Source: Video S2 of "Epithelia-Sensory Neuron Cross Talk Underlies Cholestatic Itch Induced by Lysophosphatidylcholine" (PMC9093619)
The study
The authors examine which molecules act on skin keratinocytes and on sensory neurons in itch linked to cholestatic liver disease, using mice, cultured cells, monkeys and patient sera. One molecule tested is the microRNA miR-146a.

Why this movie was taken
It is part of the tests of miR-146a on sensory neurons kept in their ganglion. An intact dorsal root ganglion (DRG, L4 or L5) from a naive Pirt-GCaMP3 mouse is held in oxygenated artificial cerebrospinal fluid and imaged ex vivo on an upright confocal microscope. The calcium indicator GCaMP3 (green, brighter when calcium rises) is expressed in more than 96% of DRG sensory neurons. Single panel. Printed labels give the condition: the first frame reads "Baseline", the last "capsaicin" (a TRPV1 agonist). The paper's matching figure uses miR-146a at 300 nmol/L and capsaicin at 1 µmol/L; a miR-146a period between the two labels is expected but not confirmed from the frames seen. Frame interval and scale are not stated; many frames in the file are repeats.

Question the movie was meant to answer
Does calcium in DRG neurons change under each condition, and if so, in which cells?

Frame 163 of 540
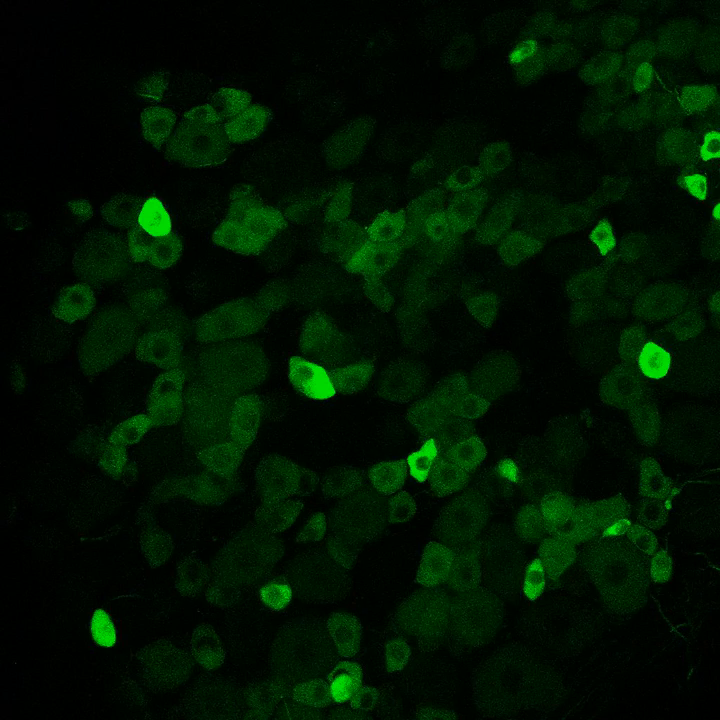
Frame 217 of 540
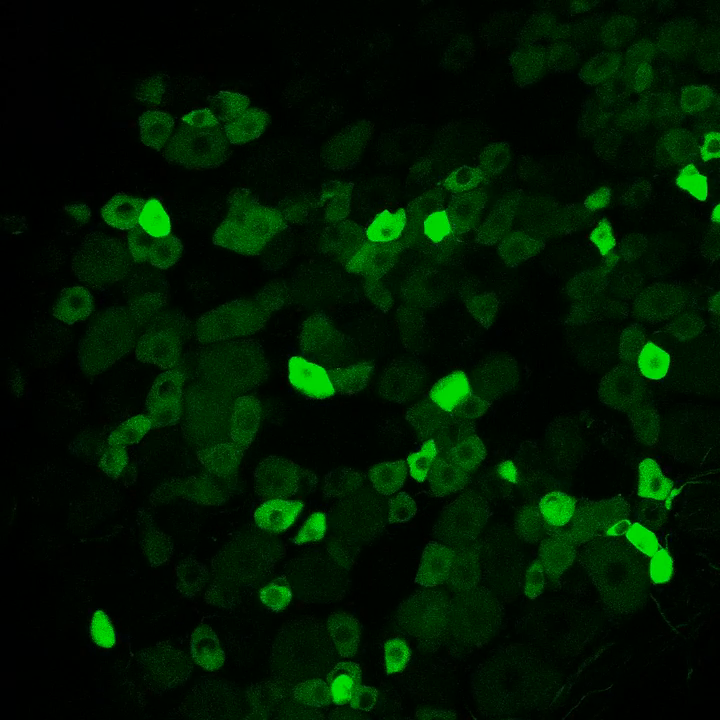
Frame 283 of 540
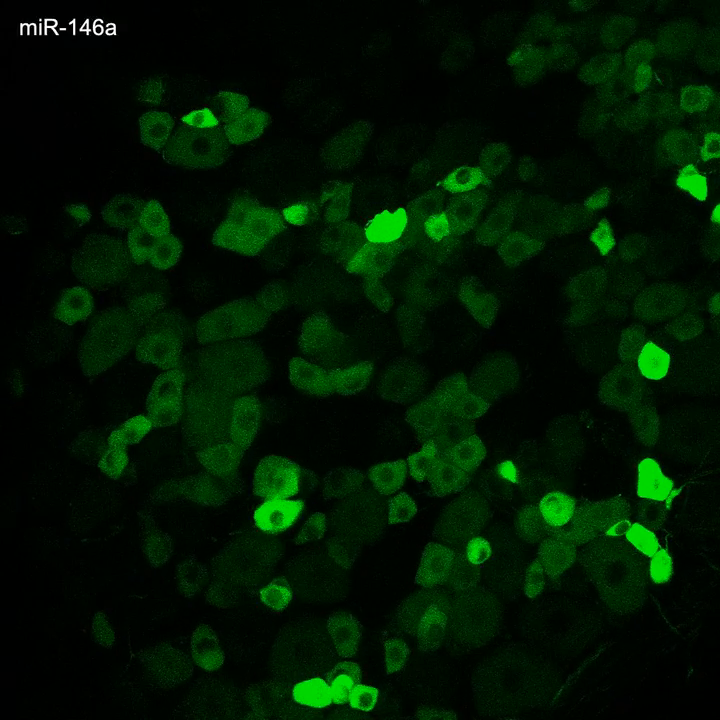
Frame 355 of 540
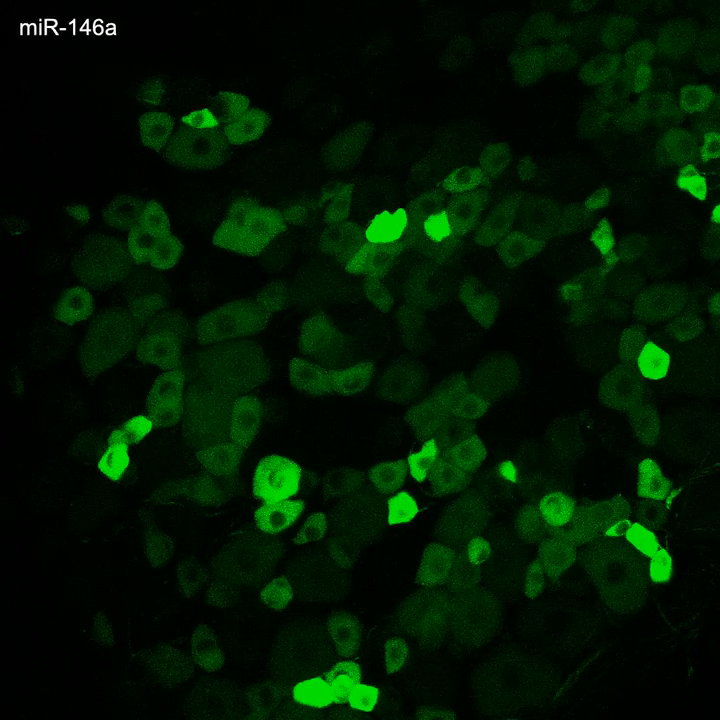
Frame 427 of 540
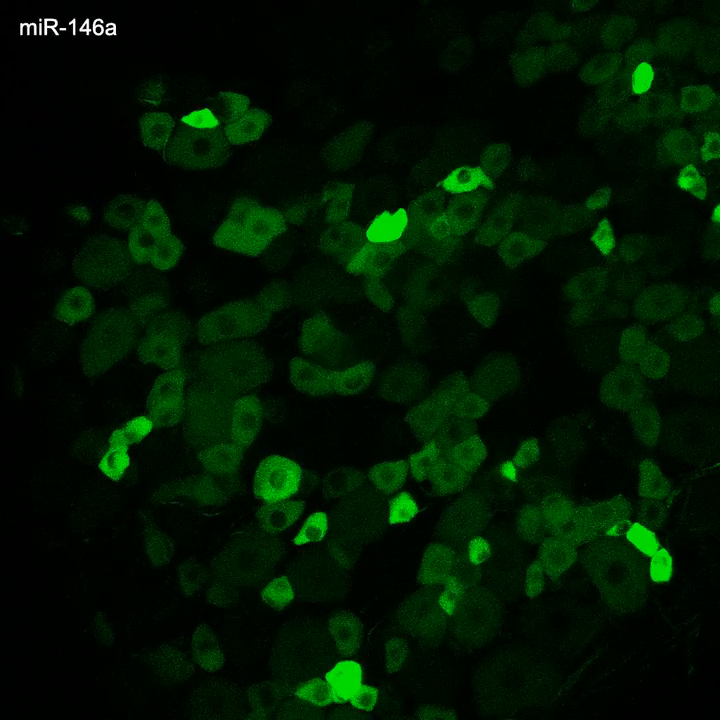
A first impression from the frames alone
A strong early miR-146a-period recruit clears its load, then stays dim under capsaicin and looks ragged. Frames: this neuron has a clear outline at baseline, is near saturation from 163, fades by about 260, and stays a faint, fuzzy patch from about 306. At 439 a nearby soma lights strongly but this one does not, although it is dim and has room to rise. This exception to the summary's claim that recruits with headroom respond to capsaicin is cleaner than the spindle neuron. Inference: either it is a TRPV1-negative cell that responds in the miR-146a period, or the load injured it and GCaMP3 leaked out, or it left the focal plane. Injury would change the meaning of recovery: fading would not always be healthy clearance.

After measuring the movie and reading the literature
The "silent" neuron did answer capsaicin
One nerve cell that lit up in the miR-146a period and seemed to ignore capsaicin in fact brightened four- to fivefold when capsaicin was added; it looked dim because it had already faded below its own starting level, probably by slipping out of the focal slice.

What could not be tested comes first. The movie has no z-stack, viability dye, high-potassium pulse, vehicle or TRPV1 block, so the cause of the fade and the route of the response are inferences. The finding concerns one cell in one movie.

A small oval neuron at the lower-left edge of the ganglion was reported to fill with calcium in the miR-146a period, recover, then ignore capsaicin while looking ragged. The first half holds. The cell rests at 22 units, starts to climb at frames 145-157, around or just before the label change, reaches about 180 from frame 163 and is back at baseline near 301-307. It then fades to half its baseline by 433. The second half fails: at the first capsaicin image it jumps from 11.7 to 58, a step also seen in a late-outline mask and in the whole box without a mask. Soma and process light up together. It was missed because the peak is about half the earlier one, beside saturated cells. This meets the first reader's own refutation test.

The fade is regional: 9 of 18 other left-margin ROIs fell below 0.7 of baseline, against 5 of 182 elsewhere. A tissue jump of about 2 px at frame 163 comes with a neighbour's abrupt loss. Drift out of the optical section is the simplest cause. The missing dark nucleus fits a section through the cell's cap, but mild stress is not excluded.

Could the capsaicin step be refocusing? Some evidence points that way: 6 of 14 other dimmed ROIs also rose, and a nearby fibre lost contrast as local haze doubled. But 7 of 14 did not rise, and the cell at 439 carries twice the signal it ever had at rest in sharp focus. A calcium rise is therefore very likely; its exact size is not. A lysed cell would not do this.

The paper already shows this neuron. By position and shape, the purple arrow of Figure 6C marks it, and Figure 6D plots a miR-146a-positive, capsaicin-negative example that dips below zero and steps to about 0.7 at capsaicin. The plotted decay is later than in the movie, and another ROI fits the trace better. No scoring rule was found in the main-text passages; the supplement cuts off where these methods begin.

I do not extend this to the paper's 27.3% capsaicin-negative class. Of 10 miR-146a-positive ROIs here that did not step, none had sunk below baseline. Nine were still high when capsaicin came, but so were 7 of the 27 that did step. The exception is thus an effect of display and baseline in one cell, not evidence of injury or missing TRPV1. The nearest other paper opened used z-stacks in a similar preparation (PMC7961361), which would test it.

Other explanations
(1) TRPV1-negative cell: about 7%. Against: large step at the same image as the field's capsaicin responders. Not excluded: a signal relayed from neighbours, or a response to solution change, as there is no block or vehicle. (2) Lysed cell that leaked GCaMP: under 3%. Against: 4-5x response and lit process; regional dimming. For: the dark nucleus is gone from frame 277, though a section through the cell's cap would also lose it. Sublethal stress with GCaMP in the nucleus: about 10%, not excluded. (3) Global bleaching: against, median level outside the left margin is 1.2x baseline before capsaicin. (4) Partial TRPV1 desensitisation: would lower the peak (110 against 207), as focal loss does; about 25%, may coexist. (5) Refocusing or neighbour haze as the whole step: about 4%; as part of it: likely (see above).

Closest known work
PMC9093619 (source, opened): same cell by arrow, labelled capsaicin(-); no focus comment found. PMC7961361 (opened), nearest other paper: pirt-GCaMP3 DRG explants, NGF and 1 uM capsaicin. Same: 96% of NGF-excited cells also respond to capsaicin; tachyphylaxis takes some responses below threshold; persistent signal hampers scoring of capsaicin. Different: NGF, flattened z-stacks, ROI positions adjusted. PMC9518861 (opened): a neuron moving relative to the imaging plane changes GCaMP intensity without activity; general method. PMC10267357, PMC8528571 (search openings only): TRPV1 desensitisation in DRG neurons. Left as new: only that this one illustrated cell shows a clear capsaicin response over its immediate pre-capsaicin level.

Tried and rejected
Refocusing as the whole step. Global bleaching. Display saturation hiding a response (peak 110 of 255). An earlier idea that focal loss inflates the published capsaicin-negative share: dropped, 0 of 10 non-stepping ROIs fit it. An old-baseline criterion does not by itself make this cell negative in the movie: 36 of 37 ROIs exceed 1.5x baseline at capsaicin, and this cell is at 2.35x. Trace matching was crude and inconclusive; the oval's own index returned NaN because of empty labels. The first ROI script failed on an empty mask, rerun in a check. ROIs are automatic watershed regions, some merged or split, and many cells clip.

